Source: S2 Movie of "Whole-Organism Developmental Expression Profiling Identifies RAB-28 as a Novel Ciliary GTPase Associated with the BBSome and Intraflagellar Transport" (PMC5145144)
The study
The authors use developmental gene expression data to look for new cilium genes in the nematode C. elegans, then study one candidate, the small GTPase RAB-28, using GFP-tagged normal and mutant forms in living worms.

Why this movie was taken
It shows phasmid (tail) sensory neuron cilia in an immobilised wild-type (N2) worm carrying transgene oqEx304: GFP::RAB-28 with the Q95L mutation, predicted to lock it in the GTP-bound (active) state, driven by the rab-28 promoter. The DNA was injected at 0.5 ng/µl to give low expression, for comparison with a higher-expressing line. Single greyscale panel; white is GFP. Brackets label the PCMC (periciliary membrane compartment, a swelling at the dendrite end at the ciliary base) and the cilia. The display is deliberately overexposed. Methods for such movies: 200 ms exposure, 4 frames per second; the caption says playback is 5x normal speed. No clock is printed and many file frames are repeats. Scale bar (blue) 2 µm.

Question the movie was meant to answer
Where is this form of RAB-28 found in the phasmid sensory endings when expressed at a low level, and does any of the signal move?

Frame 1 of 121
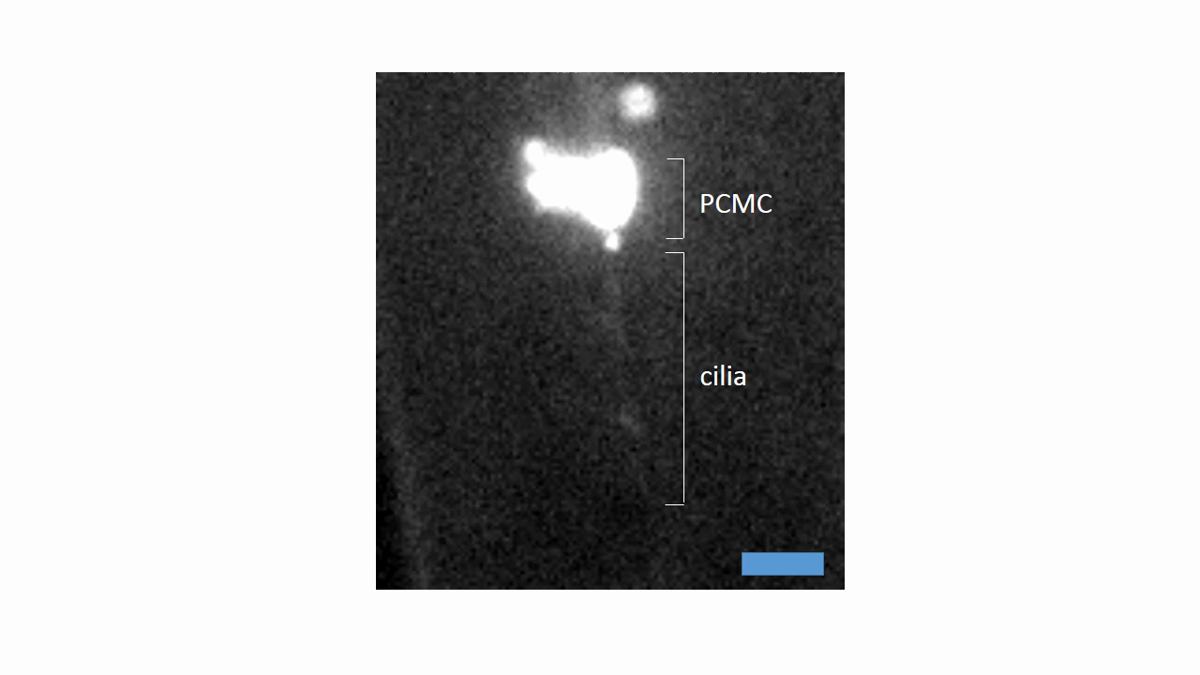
The phasmid neurons PHA and PHB sense chemicals at the worm's tail. Each dendrite ends in a swelling, the PCMC, where membrane cargo is delivered and retrieved, and from it a cilium extends through a channel formed by glia. In these cilia, kinesin-2 motors carry IFT trains toward the tip and dynein returns them, at roughly a micrometre per second, and some membrane proteins ride along through the BBSome. Rab GTPases generally hold to membranes when GTP-bound, so the Q95L form should favour RAB-28's membrane-associated state. Low expression tests whether that state enters cilia and moves without being forced in by excess protein.

At the start, GFP::RAB-28(Q95L) is overwhelmingly concentrated at the PCMC. The broad, lobed mass is probably the endings of neighbouring neurons merged together, and saturation hides any structure inside it. A compact punctum sits at its distal edge, where the ciliary base should be; a separate round spot on the dendrite side could be a carrier or another part of an ending. Only a trace reaches the cilia: a faint streak beyond the base and a weak patch about 4 µm further along. That patch could be protein on an IFT train or a stationary pool, and one frame cannot tell which.

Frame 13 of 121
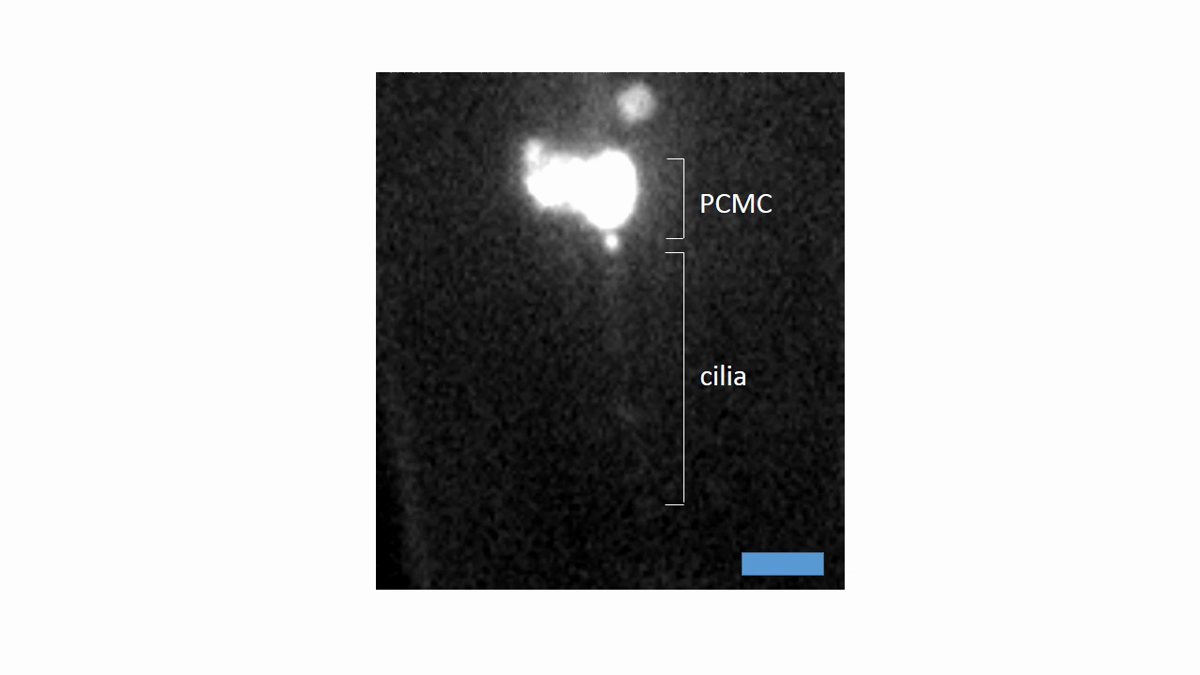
Most active-form RAB-28 stays held at the PCMC and ciliary base, but a small amount moves along the cilium toward the tip. A faint particle separates from the weak streak about 3.2 µm beyond the basal punctum and advances step by step to about 4.2 µm, at roughly 0.7 µm per second. Anterograde IFT in phasmid cilia runs at about 0.5 µm per second near the transition zone and more than 1 further out (PMC9300729), so RAB-28 riding a kinesin-2 train fits better than diffusion, which would not hold one direction. No motor is marked here.

The patch already at 4.4 µm keeps its place for the first second or so and then falls to about half its contrast. It is therefore a small stationary pool, losing protein or GFP signal, and the moving particle reaches it from the base side by the end of these 2 s.

The dendrite-side spot stays put, which argues against a fast-moving carrier. It dims along with the edges of the PCMC mass, probably from photobleaching rather than protein leaving. As saturation recedes, the mass separates more clearly into lobes, consistent with neighbouring endings lying together. The basal punctum persists, suggesting a stable local pool.

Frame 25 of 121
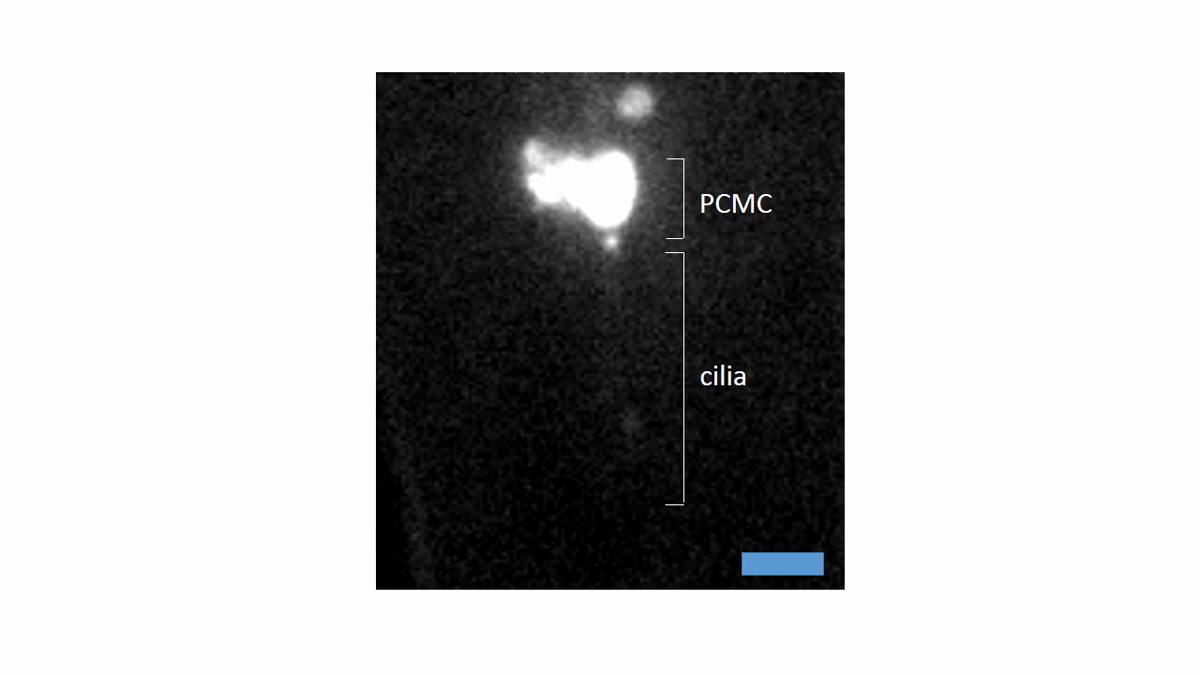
Active-form RAB-28 remains anchored at the PCMC, while the site reached by the moving particle becomes a compact, persistent pool in the cilium. The patch settles about 0.2 µm further out than where the particle met it, roughly doubles in contrast within a second, and then holds still at 4.4 µm. Bleaching cannot produce that gain, so protein carried by the arriving particle probably joined or rebuilt the pool, though a shift in focus could contribute. The site lies beyond the doublet-microtubule segment if its end is near 3.5 µm from the base, as modelled for phasmid cilia (PMC9300729), but nothing here marks that boundary.

Closer to the base, a second faint spot works outward from about 2.4 to 3.0 µm early in the interval, at about 0.5 µm per second. It is seen in only some of the successive images, so it is probably another sparsely loaded train but less certain than the first.

The PCMC lobes and basal punctum dim without changing place, which fits continued photobleaching better than export of their protein in bulk.

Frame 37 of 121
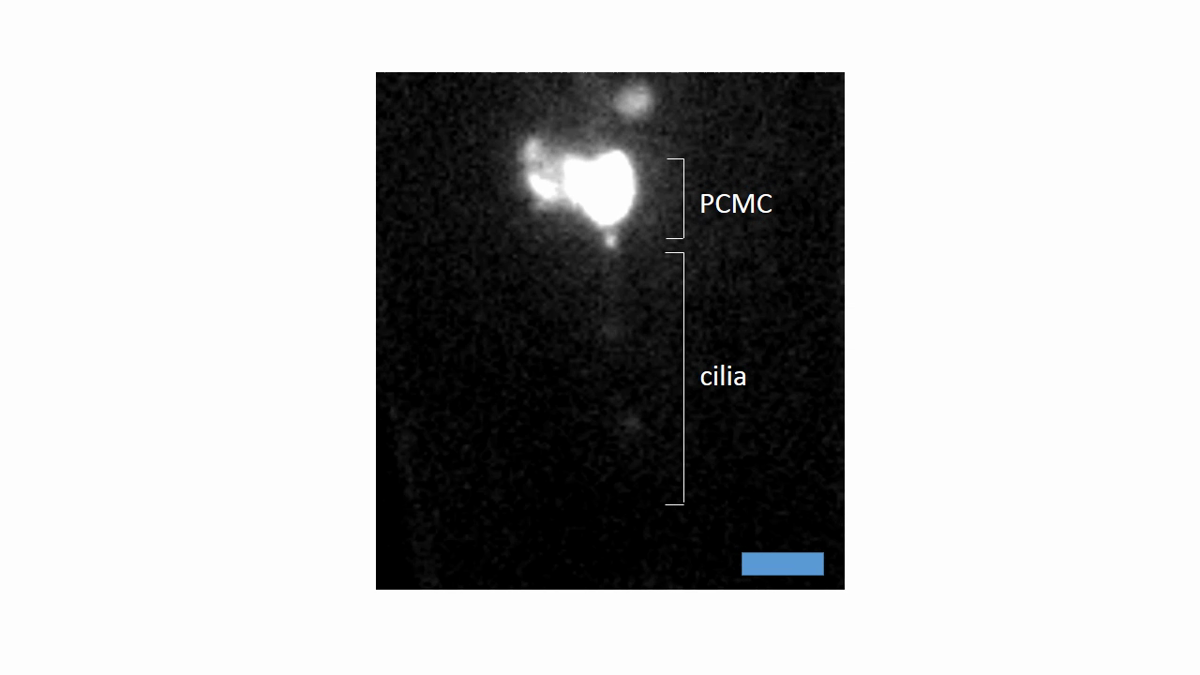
Active-form RAB-28 stays concentrated at the PCMC, and the small ciliary pool proves to be anchored rather than in transit. The distal patch, about 4.4 µm from the base, stretches into a short streak toward the tip, then becomes compact again at its old site with its contrast restored. It has now stood at this site for more than 3 s. Single IFT-dynein motors in phasmid cilia were seen to pause for about 0.7 s and at most 1 s (PMC5331336), so a train merely pausing there is unlikely. A bound pool with a little protein passing through or leaving it fits better, though a brief focus change could also draw out so weak a spot.

Closer to the base, the faint streak strengthens and lengthens, and a dim spot ends up about 2.2 µm out. It lies where an outbound train would be expected, but within this interval it gives no direction or speed.

In the PCMC, the smaller lobes separate further from the main one as they dim in place. Together with the still stationary basal punctum, this supports bleaching of a retained pool rather than its release into the cilia.

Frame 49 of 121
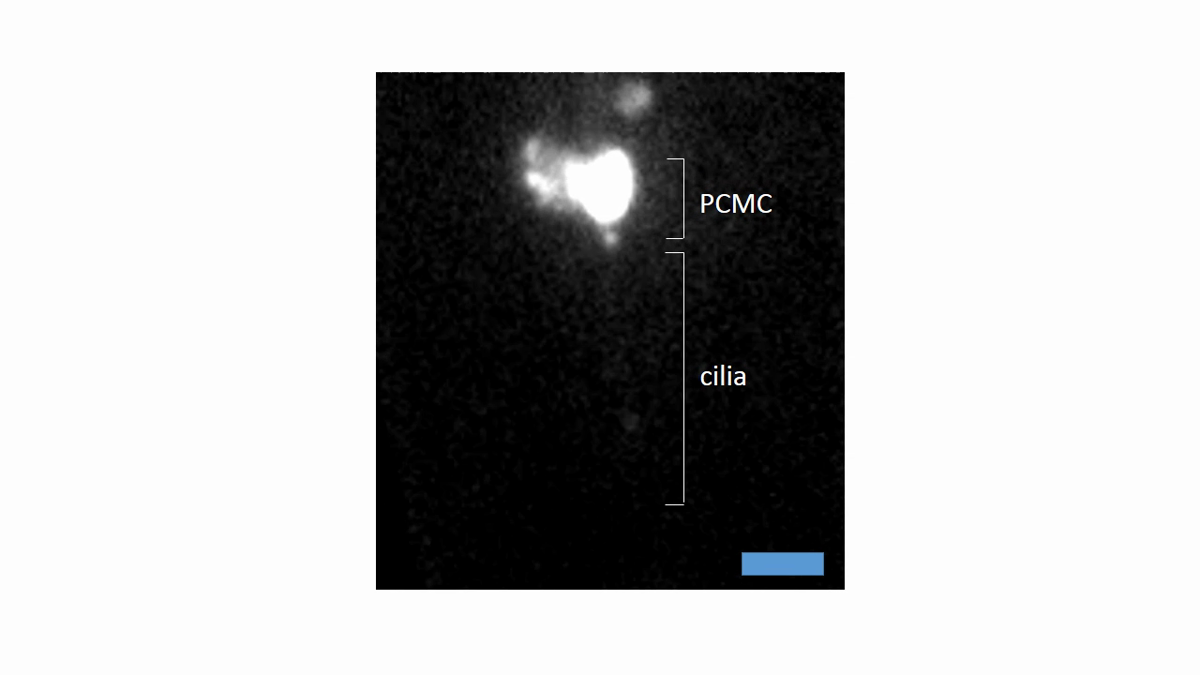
Active-form RAB-28 remains retained at the PCMC and ciliary base, and one faint spot inside the cilium now makes a slow outward journey. The dim spot about 2.2 µm out is not lost: it shifts to about 2.7 µm by mid-interval and 3.2 µm by the end, a steady advance toward the tip at about 0.5 µm per second. That is slow for this part of the cilium but within reach of kinesin-2-driven IFT. A sparsely loaded train fits it best. Since the spot is close to the noise in several images, its identity from one image to the next is inferred from the straight path.

The distal patch at 4.4 µm keeps its position while its contrast falls by a fifth or so. The moving spot has not reached it, so no arrival would be expected to brighten it yet. It remains a small bound pool.

The basal punctum, dendrite-side spot and smaller PCMC lobes also dim in place, as bleaching would predict. With bleaching lowering an already weak ciliary signal, trains carrying few GFP molecules become harder to detect.

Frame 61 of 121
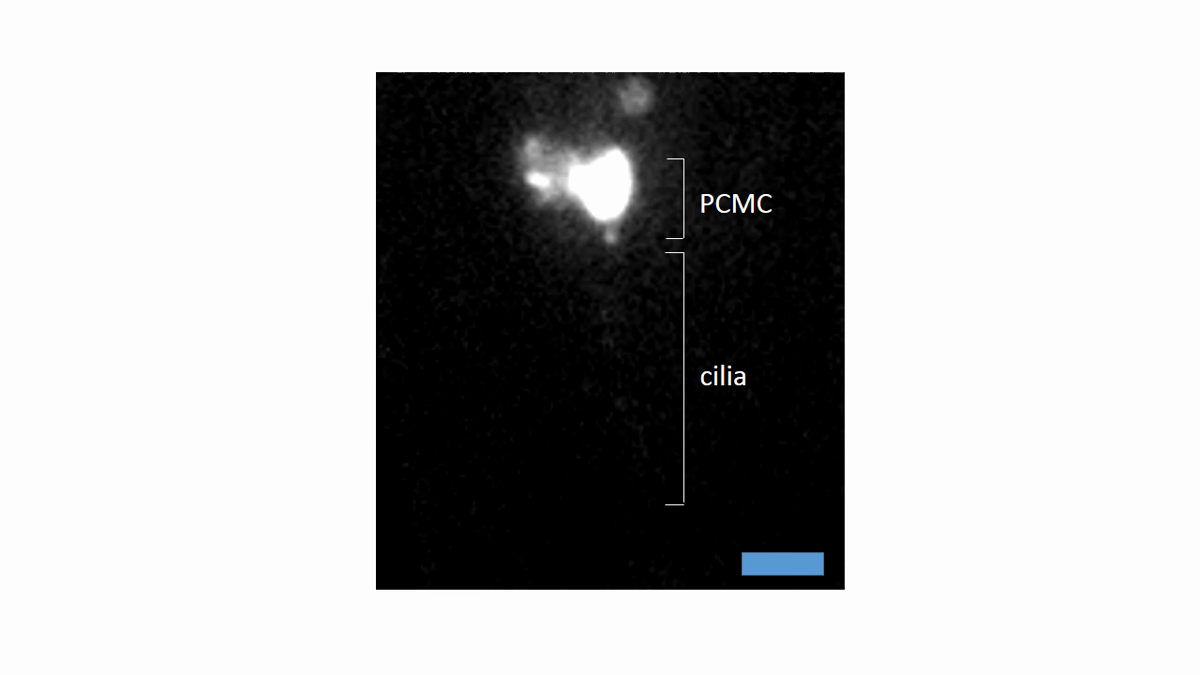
Active-form RAB-28 is still held at the PCMC and basal punctum, while the small pool in the distal cilium leaves its site. The patch at 4.4 µm goes within a fraction of a second. A spot then appears about 4.7 µm from the base and is followed by one near 5 µm or a little beyond. The pool, or part of it, has probably moved on toward the tip rather than simply broken into specks, though loss at one place and gain beside it could give the same picture.

Meanwhile the slow spot followed from nearer the base continues from about 3.2 to 4.1 µm, still at about 0.5 µm per second, and approaches the site just vacated. Fainter specks about 3 µm out and below suggest a return movement toward the base, but it is too weak to be sure. From here the tissue background falls to the bottom of the display range, so weaker protein in the cilium is cut off and its absence means little.

In the PCMC, the upper side lobe fades and blurs while the lower keeps a bright, compact core in place. The core is still close to the display's ceiling, which can hide its dimming, so even bleaching of both could explain the difference. None of these lobes visibly sends signal into the cilia.

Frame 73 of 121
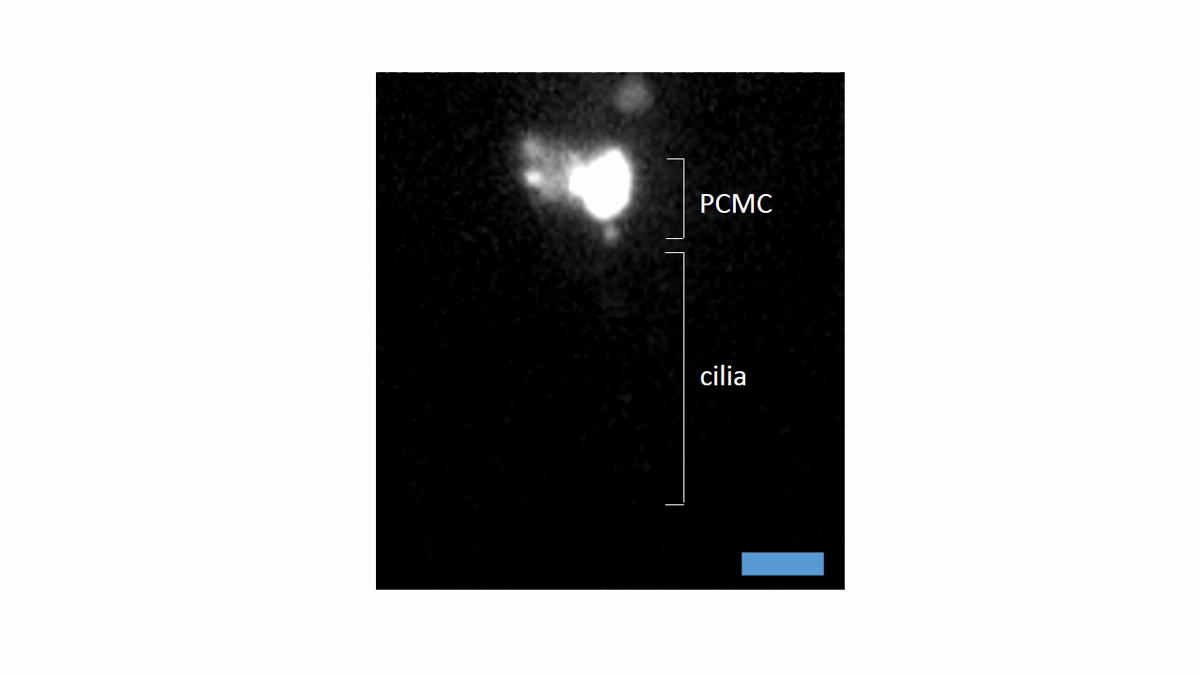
Active-form RAB-28 remains retained at the PCMC and ciliary base, and what little is visible in the cilia has slowed into two lingering spots. One, probably the particle that last came from the base, stays between about 3.9 and 4.3 µm for much of the interval without resuming a steady course, and lies nearer 3.8 µm by the end. The other lingers a little beyond 5 µm. The compact pool at 4.4 µm does not re-form with its earlier brightness, but RAB-28 still seems to pause in this part of the cilium. Both spots are barely above noise.

The basal punctum briefly draws out toward the cilium before rounding up in place. A little protein may be probing the ciliary entrance, but nothing is seen to detach there and travel on.

In the smaller PCMC lobes, the lower core shrinks from an elongated patch to a round punctum at its outer end. This could be a small membrane cluster outlasting dimmer surroundings as bleaching brings them below saturation, so new clustering need not be invoked. The upper lobe regains a compact spot, so its earlier blurring was not lasting loss of protein and was more likely a slight focus change or fluctuation.

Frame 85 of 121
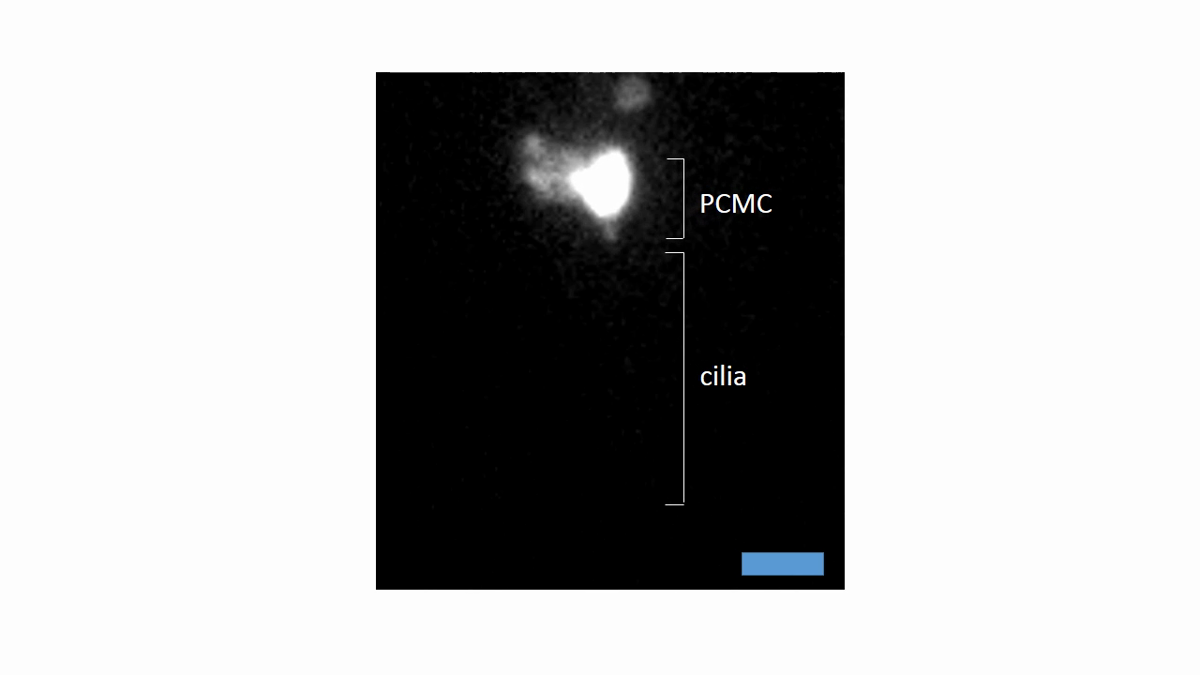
Active-form RAB-28 remains retained at the PCMC, but a faint spot in the cilium now appears to run back toward the base. It starts about 3.8 µm out and reaches about 1.4 µm in under 2 s, roughly 1.4 µm per second, the direction and pace expected of a train returned by IFT dynein. It drops out of sight in the middle of the run, so this is probable rather than certain. A spot near 5 µm stays behind.

The small cluster in the lower of the PCMC side lobes does not last. Its bright core weakens in place, with the clearest drop midway through the interval, and ends up barely brighter than the surrounding membrane. The idea of a cluster outlasting its surroundings therefore needs correcting: this core fades faster than they do, which bleaching alone would not readily explain. RAB-28 may be dispersing along the membrane or leaving on a small vesicle, but no departing particle is visible, and a slight focus change could also dim the core.

At the ciliary base, the round punctum becomes a dimmer, tapered extension of the PCMC. Its protein may be spreading locally or drawing back toward the PCMC, though it has flickered like this before.

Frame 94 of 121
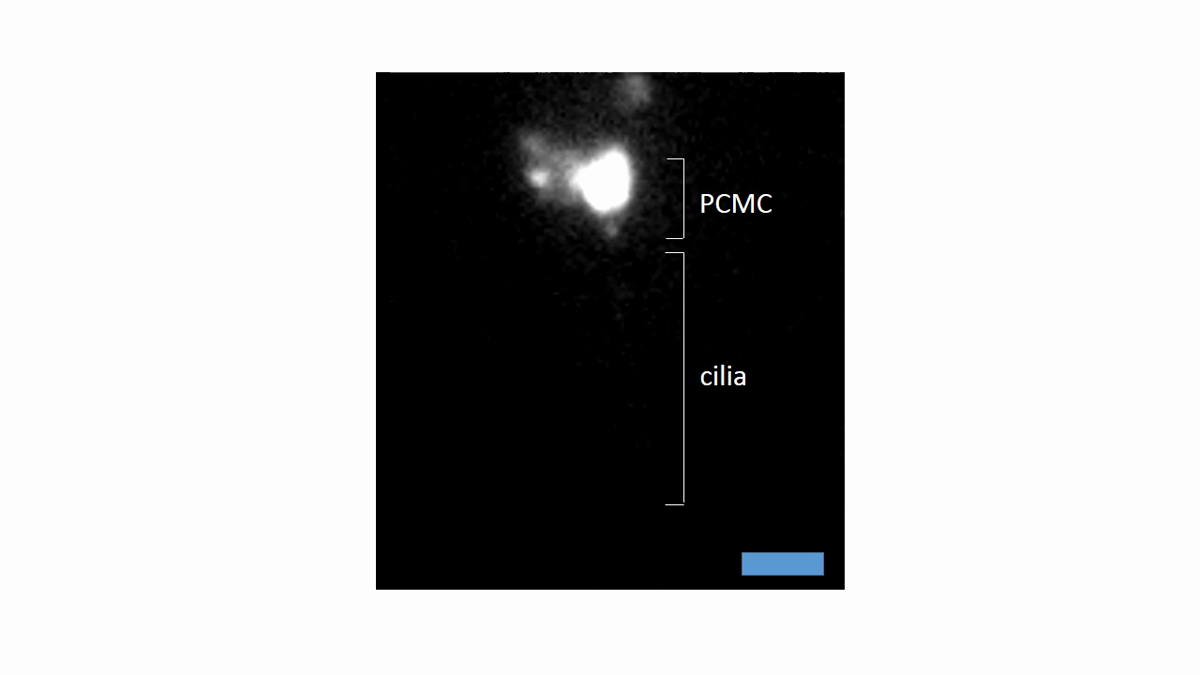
Active-form RAB-28 builds up again at the same site in the lower PCMC side lobe, while the main pool stays at the ciliary base. The core that had nearly merged with its surroundings brightens progressively early in the interval and then persists as a compact punctum. This revises the previous note: the earlier dimming was reversible, so permanent dispersal or departure on a vesicle is now less likely. Bleaching cannot produce a gain. RAB-28 may be reclustering at a membrane site, or a small endosome may be shifting in depth. The upper lobe becomes more diffuse as the lower sharpens, so a focus change would have to affect the two differently, which is possible if they lie at different depths.

The basal extension shortens to a dim spot without sending anything outward. In the cilium, a faint speck moves from about 2.7 to 1.8 µm from the base at roughly a micrometre per second. It could be another returning train, but so little signal clears the display floor that it supports the earlier inward run only weakly.

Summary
Phasmid sensory neurons deliver and retrieve membrane cargo at the PCMC, while IFT motors carry trains along each cilium; some membrane proteins ride them through the BBSome. Active-form RAB-28 is probably membrane-bound here and stays overwhelmingly at the PCMC throughout. The recording ends at frame 94, and from frame 96 the same images play again. Its 63 distinct images cover about 15.5 s at 4 per second, so 12 file frames are about 2 s.

At frame 1, a punctum marked the probable ciliary base, with traces just beyond it and a patch 4.4 µm out. A faint particle moved outward to that site (frames 5–14), after which the fading patch brightened and stood still until frame 52. A second, slower particle travelled outward from frame 37 to 60. As it neared, the patch vanished from its site and spots appeared up to about 5 µm out. Later signal was barely above the display floor, with one probable run back to the base (frames 73–84). Widespread dimming, including the surrounding tissue, fits bleaching and reveals separate PCMC lobes, probably neighbouring endings. In one side lobe, a compact core emerged by frame 73, weakened by 85 and returned by 94.

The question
Low-level active RAB-28 is mainly at the PCMC, with a smaller pool at the probable ciliary base and a trace in the cilia, best seen at frames 1–52. Saturation hides detail within the PCMC and prevents measurement of the ciliary fraction.

Some of the trace does move. Along the cilium, but not along parallel lines beside it, faint signal advances toward the tip at about 0.5–0.7 µm per second, clearest at frames 5–14. Return movement at about 1.4 µm per second is probable. Both fit IFT, and more strongly expressed active RAB-28 shows slanted tracks in wild type but not in bbs-8 mutants (the paper's S1 Movie); later work also reports its IFT in phasmid cilia (PMC7043889). Excess protein is therefore not needed for transport. The tracks are too few and weak for train frequency, and no IFT protein is marked here.

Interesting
1. A distal patch is rebuilt as a moving particle arrives, stands still for about 6 s (frames 16–52), then leaves. IFT-dynein motors pause for at most about 1 s (PMC5331336), so this looks like a bound pool that trains can feed and perhaps empty. Confidence is high that it is stationary, moderate that arrival fed it, and low about its site. Imaging with a tagged IFT protein and a segment marker would test this.

2. A side-lobe core fades and returns (frames 73–94). RAB-28 may recluster on membrane, or an endosome may shift in depth or be replaced by a neighbour, since the returning core lies about 0.1 µm away. Confidence is low to moderate. Fast z-stacks with membrane and endosome markers, unsaturated, could distinguish these.

3. The basal punctum and dendrite-side spot both end about 0.2–0.3 µm further toward the dendrite (frames 1–94), while the side-lobe core shifts less that way. Slow worm drift, plus the punctum's fading into the PCMC's edge, is likelier than transport. Confidence in the shift is moderate, and low in any biological cause. A fixed transition-zone marker would reveal drift; FRAP would then test punctum exchange.

